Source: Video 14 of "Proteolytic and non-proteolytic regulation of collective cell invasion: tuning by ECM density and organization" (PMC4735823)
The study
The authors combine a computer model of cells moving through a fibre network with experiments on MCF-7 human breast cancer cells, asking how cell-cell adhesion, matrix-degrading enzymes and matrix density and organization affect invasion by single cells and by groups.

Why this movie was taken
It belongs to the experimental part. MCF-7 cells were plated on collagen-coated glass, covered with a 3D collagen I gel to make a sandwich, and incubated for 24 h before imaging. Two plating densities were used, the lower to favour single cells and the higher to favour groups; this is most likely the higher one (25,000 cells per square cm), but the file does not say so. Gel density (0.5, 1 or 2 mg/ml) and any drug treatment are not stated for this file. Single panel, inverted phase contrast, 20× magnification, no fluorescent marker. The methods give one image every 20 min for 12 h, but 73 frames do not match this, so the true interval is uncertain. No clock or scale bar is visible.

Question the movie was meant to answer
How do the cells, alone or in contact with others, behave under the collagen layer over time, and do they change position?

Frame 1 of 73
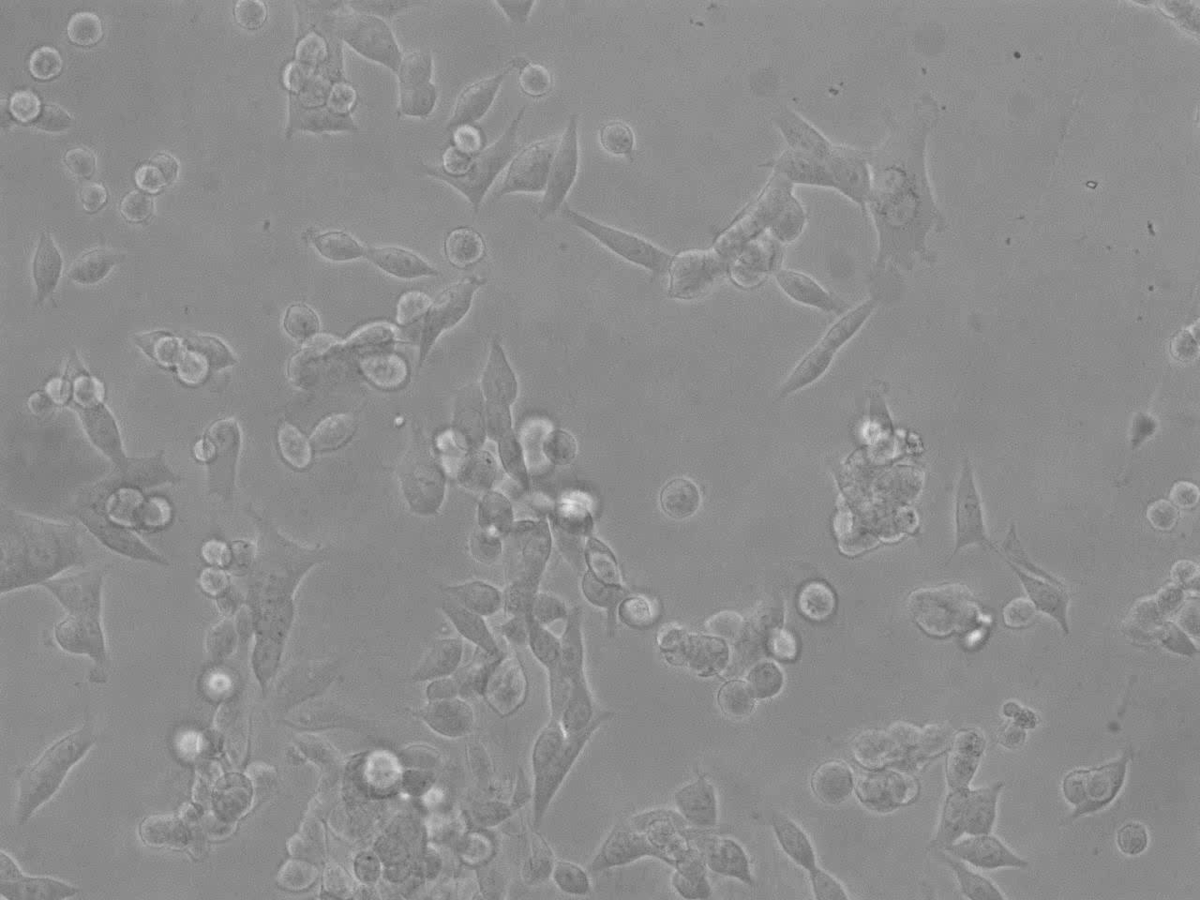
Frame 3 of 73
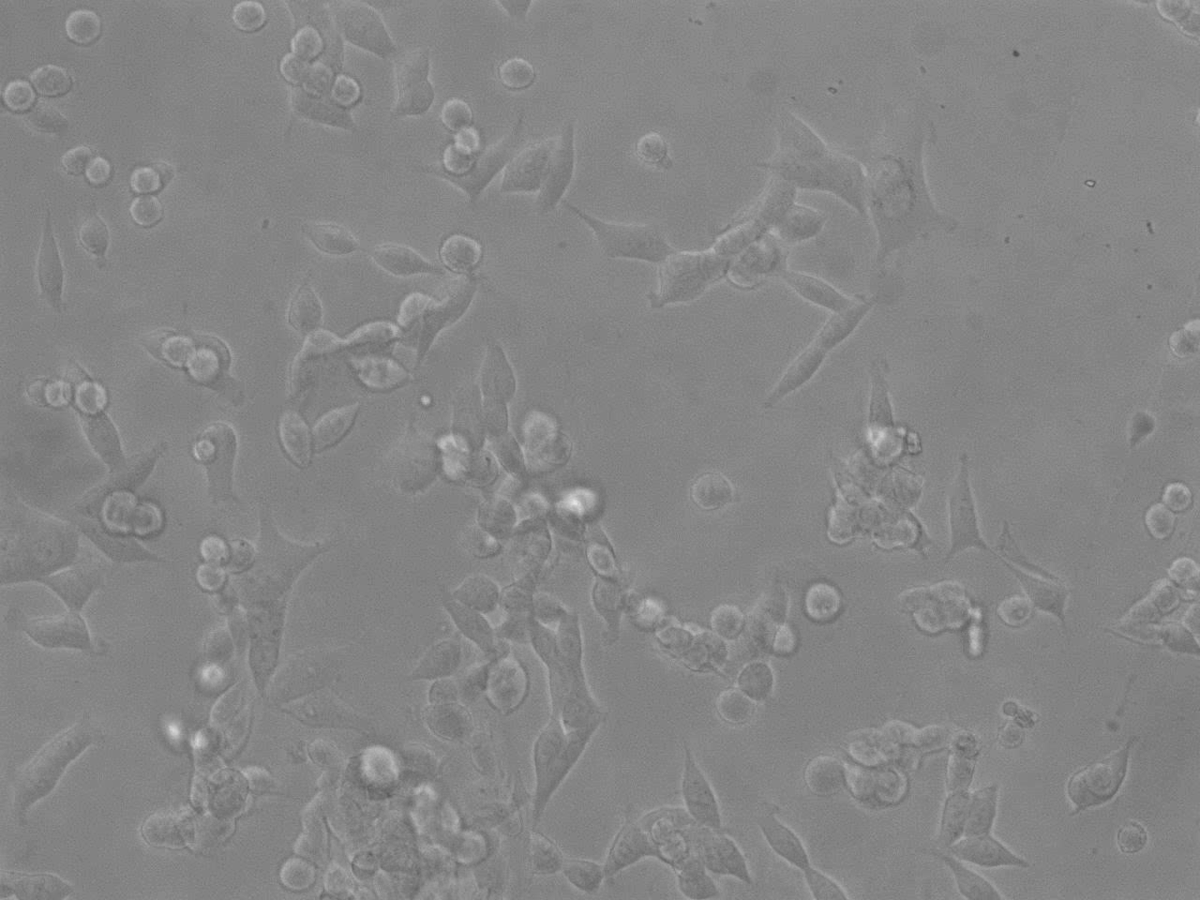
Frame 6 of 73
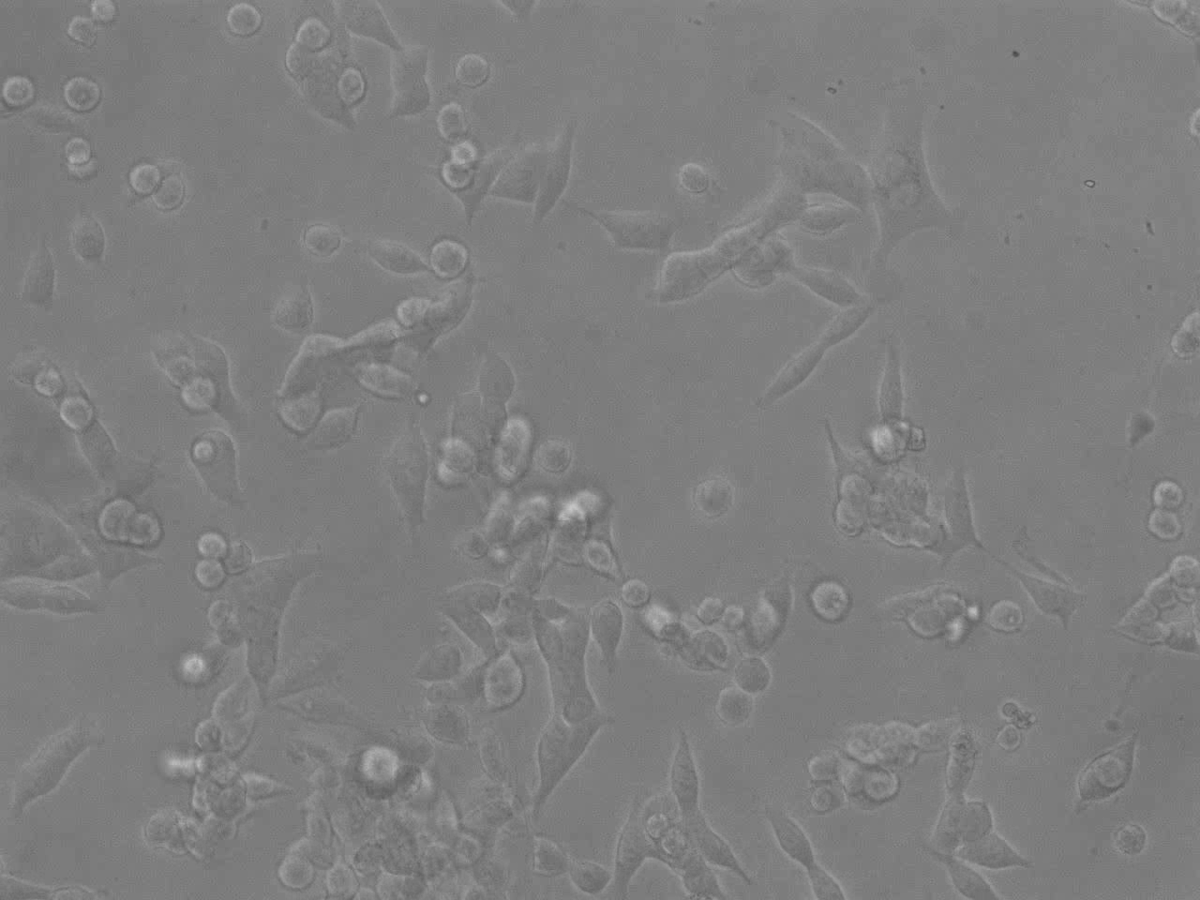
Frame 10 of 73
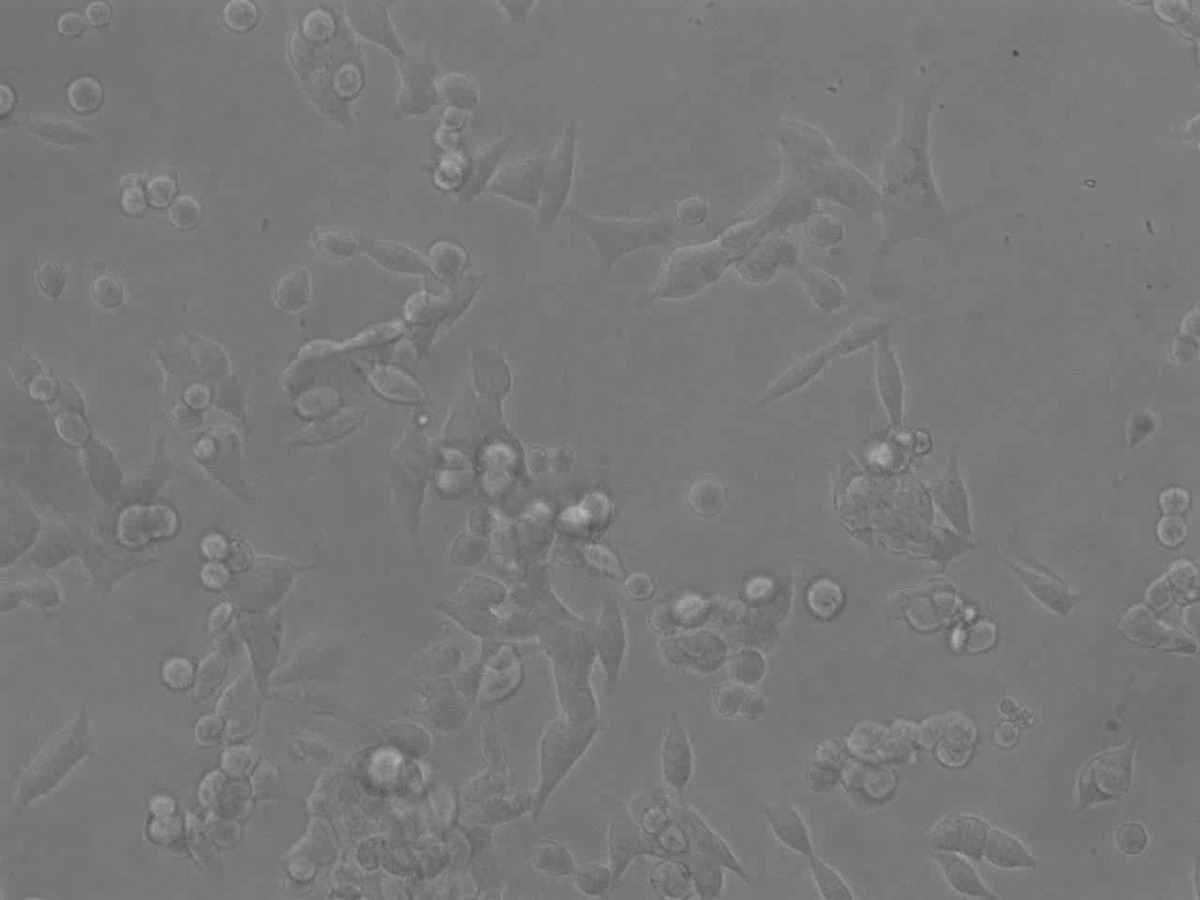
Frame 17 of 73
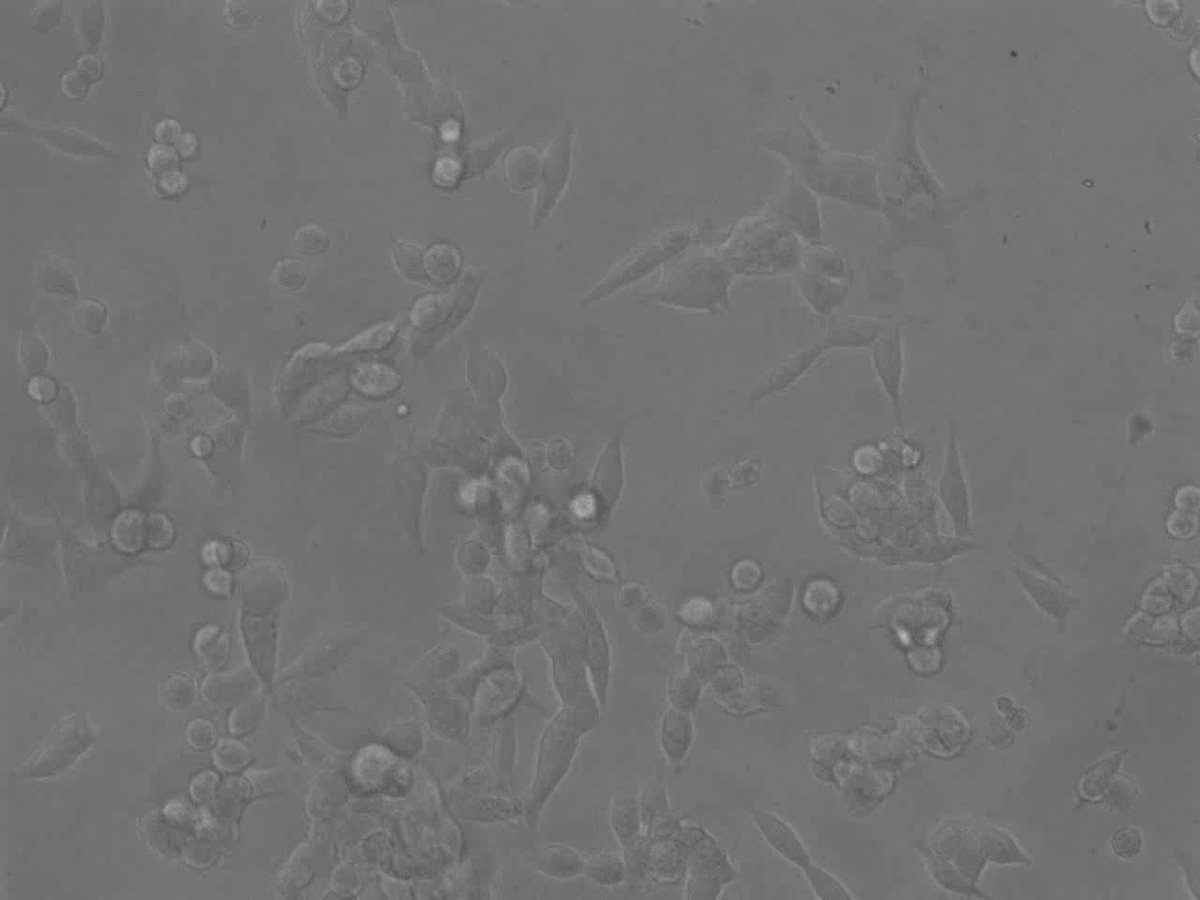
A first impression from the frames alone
The clearing widens and gains a smooth rim instead of being closed. Seen: at frame 1 the space between the left-hand string and the central string is narrow and ragged, with a broad spread cell reaching into it. By frames 44-60 it is wider, bounded by a concave lower-left arc and a nearly straight edge on the central string. By frames 62-73 the central edge is ragged again and cells lie inside. Established: a tensile actin cable can smooth a multicellular edge, and a purse-string normally shrinks a gap. Inference: cells here may be pulled outward into the strands, as in dewetting of a cohesive layer, with the smooth rim marking a temporary balance between line tension and matrix grip. The notes record the band but not its growth or its temporary smoothness.

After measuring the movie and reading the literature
Cancer-cell gap gains smooth edge without widening
In one movie of breast cancer cells under collagen, a single cell-poor clearing does not grow over time; the strands around it join up almost completely, and the ragged cells along one side line up into a smooth edge, about half of which roughens again later.

The claim has a growth part, a shape part and a mechanism. No actin, tension or depth test can be run on this phase-contrast file, so the mechanism is untested; what follows concerns one clearing.

It does not widen. In a trace of nine frames, 8 of 8 later frames are no larger than frame 2, whether I take the space between strands or only the bare ground with every visible cell removed. The loss by frame 60, 7-11%, is only 2-3 times the tracing error, so real shrinkage is uncertain, and my first trace overstated it. Two measurements go the other way for a time: an automatic area rises by roughly 10-20% towards frames 29-33 before falling, and bare ground in the middle rows rises to frame 26 while a large spread cell narrows. Both are over before frames 44-60, where the reader saw widening. That impression may come from fading: the same spread cell is still there when contrast is restored.

The smooth rim is real but later than stated. The central edge deviates from a line by about 12-13 px until frame 36, and by 4 px at frames 53-60. The dip weakens at a looser threshold and is lost at the loosest. None of 33 degraded versions of early frames became that smooth, though strong compression halved some. The roughness returns only in part: rows 575-650 remain straight to 2-3 px to the end, while rows 520-575 roughen as thin material from the string above pushes in. The late cells inside include one that was already lying there and rounded up; division is inferred.

What does change is enclosure. The upper left is open in frame 2, and the left string reaches the upper chain by about frames 48-53; the upper right is too faint to call closed. In low-density Video 13, one ring forms by chain ends meeting. I therefore favour strands moving and joining around an already empty space, with cells aligning along one side. Dewetting needs growth and a retreating edge and finds neither. A cable, or one flattened border cell, could produce the smooth line and cannot be told apart here.

The paper uses the movie for cell tracking and reports no gap or rim. Purse-string-like behaviour at naturally concave colony edges is published, as are gap edges that stall on patterns. What is left is one ordinary example in a new setting.

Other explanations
1. Dewetting, strands pulled outward so the hole grows: about 4%. Needs area gain at frames 44-60 and a retreating edge; neither is found. The early temporary rise keeps it above zero.
2. Actin cable smoothing the rim: about 30%, compatible with the best explanation. For: an unbroken bright line past about three cell bodies, straight to 2-3 px in rows 575-650. Against: phase contrast shows no actin, and the edge hardly advances.
3. One thin flattened cell lining the string: about 25%. Borders cannot be resolved, so neither shown nor excluded.
4. Fading contrast or compression: about 10% as the whole cause of the smooth rim (control in a check against it, with the loss at lowest quality counted for it). It is a likely reason that the clearing seemed wider, since the left spread cell fades from view yet is still there when contrast is restored; this is inference about the reader.
5. A groove or boundary in the collagen: about 5%; not testable.
Items 2 and 3 can hold together with the best explanation, so figures do not sum to one.

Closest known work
Nearest: PMC12527913 (opened, passages): MDCK colonies with naturally arising concave and convex edges; lamellipodia at convex edges, purse-string-like behaviour at concave ones. Same: curved edges that arise unaided. Differs: MDCK, actin and ER labelled, no collagen layer on top. PMC4309897 (opened, passages): keratinocyte gaps over non-adhesive patches, closing by purse string at 100 um, barely advancing at 200 um, and reaching an equilibrium-like halt on an ellipse. Same: a gap edge that stops without closing. Differs: patterned non-adhesive gap. PMC13469578 (opened, passages): model of holes arising in confluent layers, with cells aligned along the border; here the space was never filled. PMC2897802 (opened, passages): MCF-7 alone in collagen form round clusters over weeks. PMC4510701 and PMC10482382 (abstracts only): geometry and curvature select crawling or cable. Left as new: only the setting, MCF-7 strands under a collagen layer, one clearing, cause unknown.

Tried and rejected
Automatic ray area: unreliable because of compression blocks and fading cells; its early rise is reported above. First polygon trace: the window left out the top of the clearing and jittered x only, so it overstated the loss; replaced by a check. Dust and bead tracking: one speck shifted about 10 px in x over the movie, small against the clearing (over 200 px wide); the second speck and the bead track jumped to other objects. Frame-to-frame shifts are at most 0.7 px. Patch registration in a check failed and was ignored. No repeated frame (no near-zero frame difference). Searches for epithelial dewetting returned mainly materials papers, so finding nothing there is weak evidence. Frame interval not fixed: 10 min would fit the stated 12 h, 20 min would give 24 h.

